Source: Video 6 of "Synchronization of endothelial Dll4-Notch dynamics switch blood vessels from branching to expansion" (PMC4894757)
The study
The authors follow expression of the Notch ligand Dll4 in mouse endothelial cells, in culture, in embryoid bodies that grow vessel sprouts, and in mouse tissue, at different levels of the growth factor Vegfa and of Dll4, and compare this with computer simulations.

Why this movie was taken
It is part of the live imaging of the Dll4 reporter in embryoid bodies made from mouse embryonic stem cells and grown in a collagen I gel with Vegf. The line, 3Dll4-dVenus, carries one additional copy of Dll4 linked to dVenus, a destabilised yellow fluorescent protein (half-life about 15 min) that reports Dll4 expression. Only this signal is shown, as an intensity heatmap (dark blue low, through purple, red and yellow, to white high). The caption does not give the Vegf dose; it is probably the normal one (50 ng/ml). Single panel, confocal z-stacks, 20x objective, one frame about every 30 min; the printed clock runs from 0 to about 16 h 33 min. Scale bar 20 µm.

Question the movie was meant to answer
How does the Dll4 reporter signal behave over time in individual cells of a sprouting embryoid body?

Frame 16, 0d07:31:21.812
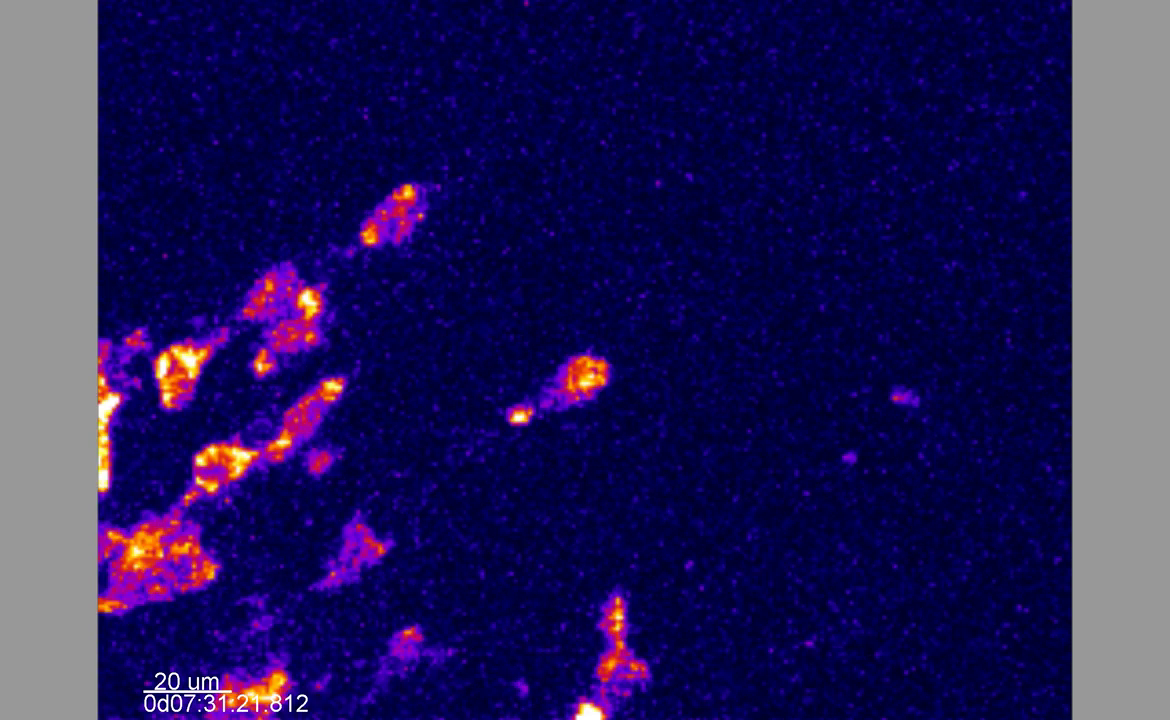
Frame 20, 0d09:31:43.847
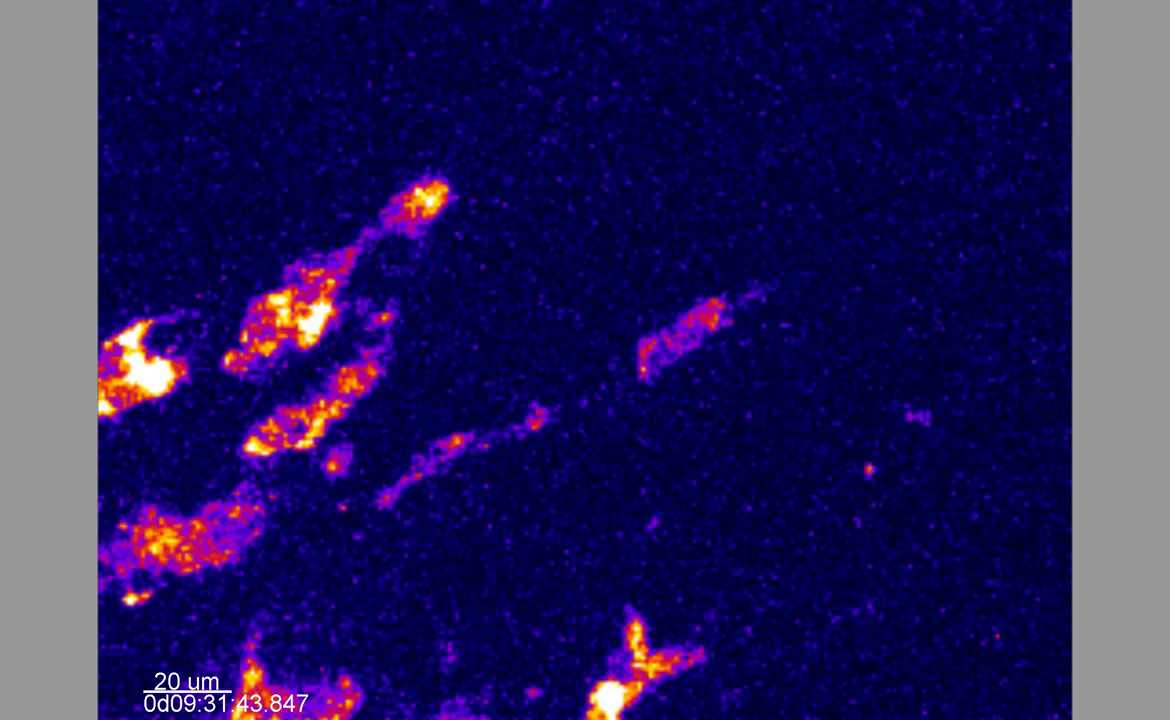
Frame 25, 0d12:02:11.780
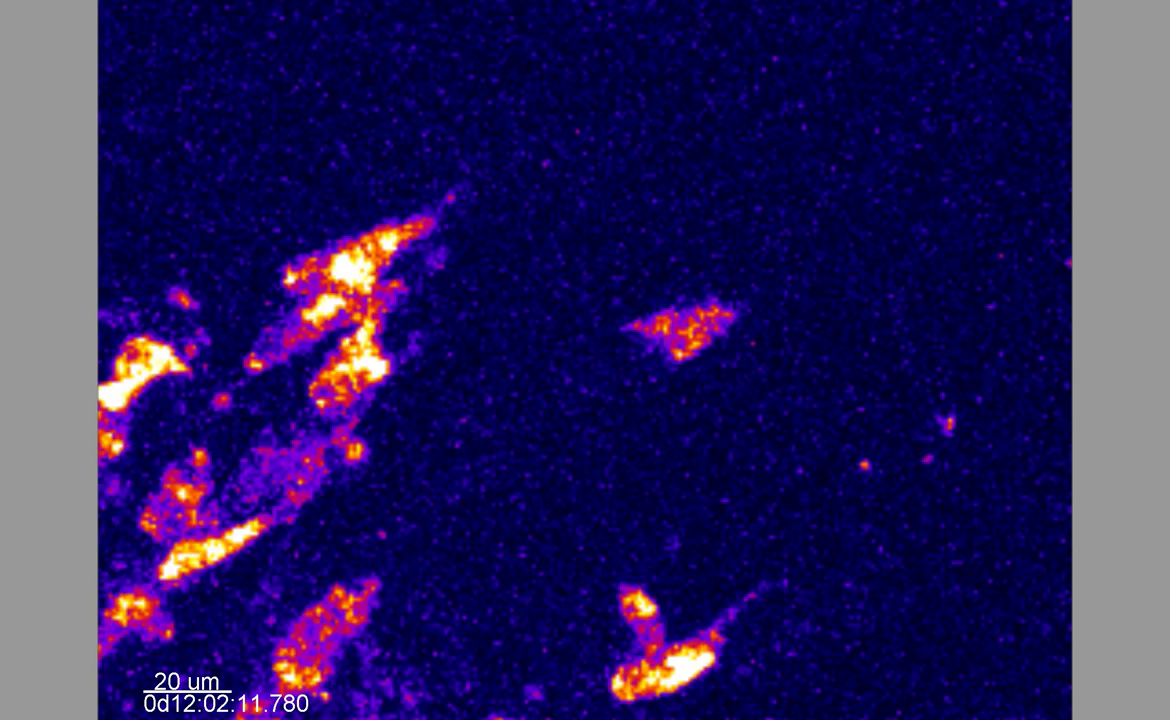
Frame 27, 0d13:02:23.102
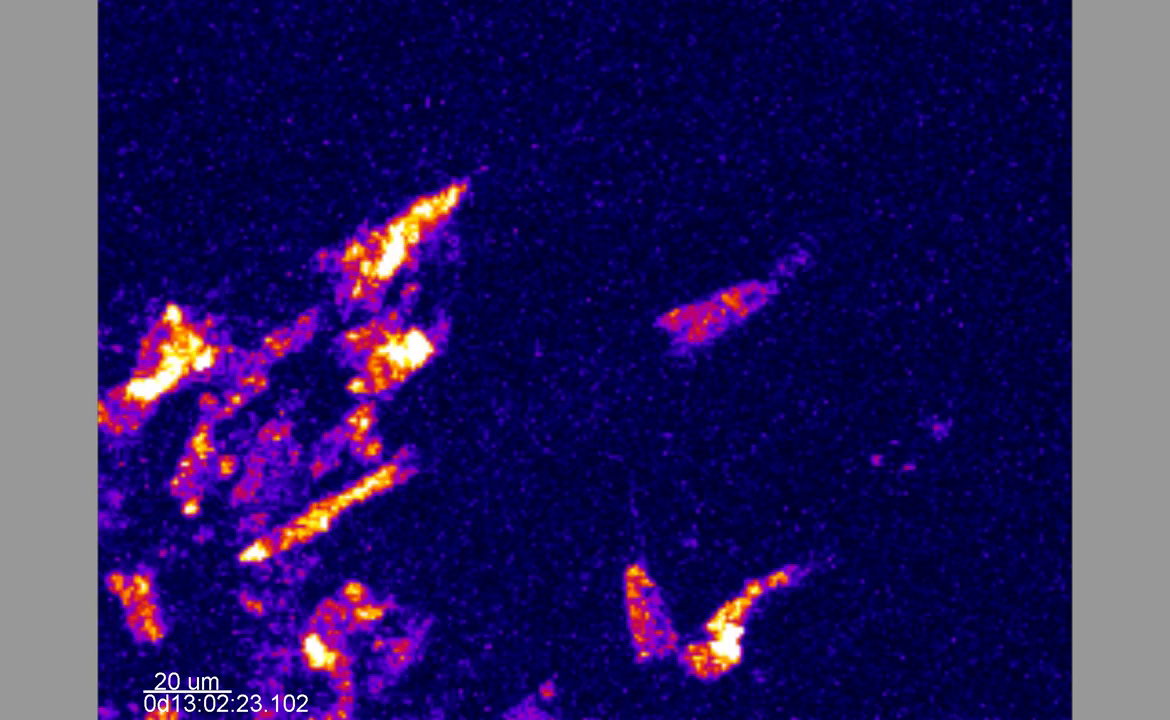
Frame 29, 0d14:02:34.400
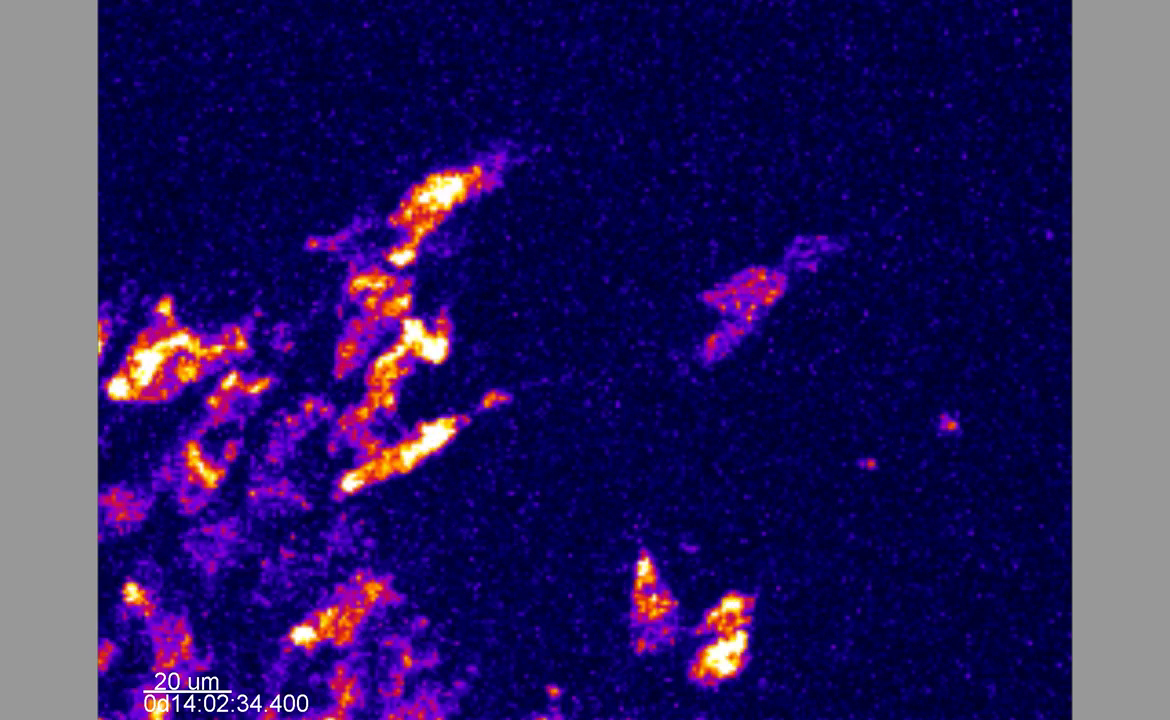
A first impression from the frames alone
Neighbouring clustered cells gain Dll4 reporter together while cells away from them lose it. Seen: from about 8:01 to 11:02 the outer, upper and lower cluster cells all become brighter, reaching near the top of the scale, as they are bridged or pressed together. Over overlapping hours the isolated foremost cell loses nearly 40% of its summed signal (7:31-10:01) and the broad lower-strand cell fades. Known: simple lateral inhibition predicts divergence between touching cells. Inference: a contact-linked group may rise in phase as a local domain, which the notes' pairwise high-low reading does not capture. Compaction, overlap in the projection and saturation could explain part of the rise.

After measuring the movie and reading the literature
Crowding cells brighten, but no shared switch shown
In one growing mouse vessel sprout, the signal for the Notch ligand Dll4 rises modestly in an outer cell and a neighbouring pair as they bunch up, but merging and packing of cells exaggerate the effect, and nothing measured shows that contact links the rises.

First, what is missing. A contact-linked rise of Dll4 needs volume-normalised signal, Notch inhibition, and touching pairs that co-vary more than distant ones. The first two cannot be run on this colour-coded projection. The third was run and gave no excess (outer-upper -0.56, outer-lower 0.34, upper-lower -0.39), but seven or fewer differences per pair cannot exclude one.

The brightening is visible in all three cluster bodies. Two of these are not single cells. The upper body absorbs a separate left neighbour at frames 18-19, and the lower is two bodies that fuse in projection at frame 20. Counting every contributor, 2 of 3 bodies gain summed signal between frames 17 and 23: the outer cell by 26% and the upper pair by 20%, both with flat area. The lower pair loses 11% while shrinking by 26%, so packing alone raises its colour.

Several measurements go against a simple dismissal. From frame 18 all three bodies rise by 13-17%, and the cluster total rises 9-14% from frames 16-18. From frame 15 only the outer cell gains. The result therefore depends on the chosen start. I withdraw an earlier reading that total signal is conserved.

The contrast with cells away from the cluster is also mixed. The foremost cell falls 40-47% by 10:01, as stated, and 3 of 4 bodies outside the cluster fall. But the foremost cell then recovers; the authors' own trace has it climbing from 9.5 to 11.5 h. The fading broad cell lies in a strand beside a very bright cell. A lower-right pair away from the cluster brightens in the same hours, mean 87 to 121, although it enters across the field edge and its two cells touch each other.

Four other movies give no answer: the binned test missed synchrony even in the high-Vegf movie where the paper reports it.

The source paper plots the foremost cell and one follower from this movie, not the cluster. It says the movie shows individual cells rising and falling, finds no neighbour synchrony in normal-Vegf sprouts, and reports synchronised clusters at high Vegf or extra Dll4. What survives here, modest rises in an outer cell and an upper pair, fits that description of individual fluctuation.

Seen: one event in one cluster, 2 of 3 bodies gaining signal. Untested: cause, coupling and depth. My best account is coincident individual rises exaggerated by merging and packing (about 75%); a contact-linked domain is about 12%.

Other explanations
1. Contact-linked in-phase Dll4 domain, about 12%. For: 3 of 3 bodies rise from frame 18; outer and upper sums trend together (level r 0.67). Against: only 2 of 3 from frame 17 and 1 of 3 from frame 15; the outer cell was already rising at frames 15-17, before the clear bridge at 18-19; no excess co-variation (low power).
2. Pure projection and packing with no real gain, about 5%. For: lower pair. Against: outer and upper gain summed signal with flat area.
3. Depth or focus change, about 5%: not excluded for the outer cell; background is flat and other cells fall in the same frames.
4. Shared local Vegf or matrix cue, about 3%: no data.
Saturation is not a rival for creating the gain, since clipping hides signal.

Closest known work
PMC4894757 (source, opened): nearest. Same movie and reporter; individual cells rise and fall; neighbours synchronise at high Vegf or high Dll4, not in normal-Vegf sprouts. Left as new: only a count for one unplotted cluster (2 of 3 bodies gain signal), with no coupling shown. PMC4894754 (Insight article, opened): summary of the same result. PMC5113036 (opened in passages): two-cell model in which both neighbours can hold an intermediate Dll4 level for long periods; theory, and a plateau rather than a joint rise. PMC4654812, PMC6015056, PMC4196275: seen only as search openings, not opened.

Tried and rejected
My first reading, that total cluster signal is conserved and the effect is mainly compaction: withdrawn. It holds only for frame 15 as baseline; from frames 16-18 the total rises 9-14%, and outer and upper areas are flat. Global gain drift: background flat. Saturation: reweighting does not change the signs from frame 17. Far debris as a brightness standard: failed, moved out of the box. Debris beside the cluster: its outline grew. Binned synchrony in four other movies: positive control failed. Pairwise differences: no excess, too few points. Frame 25 was not split because outer and upper bodies merge.

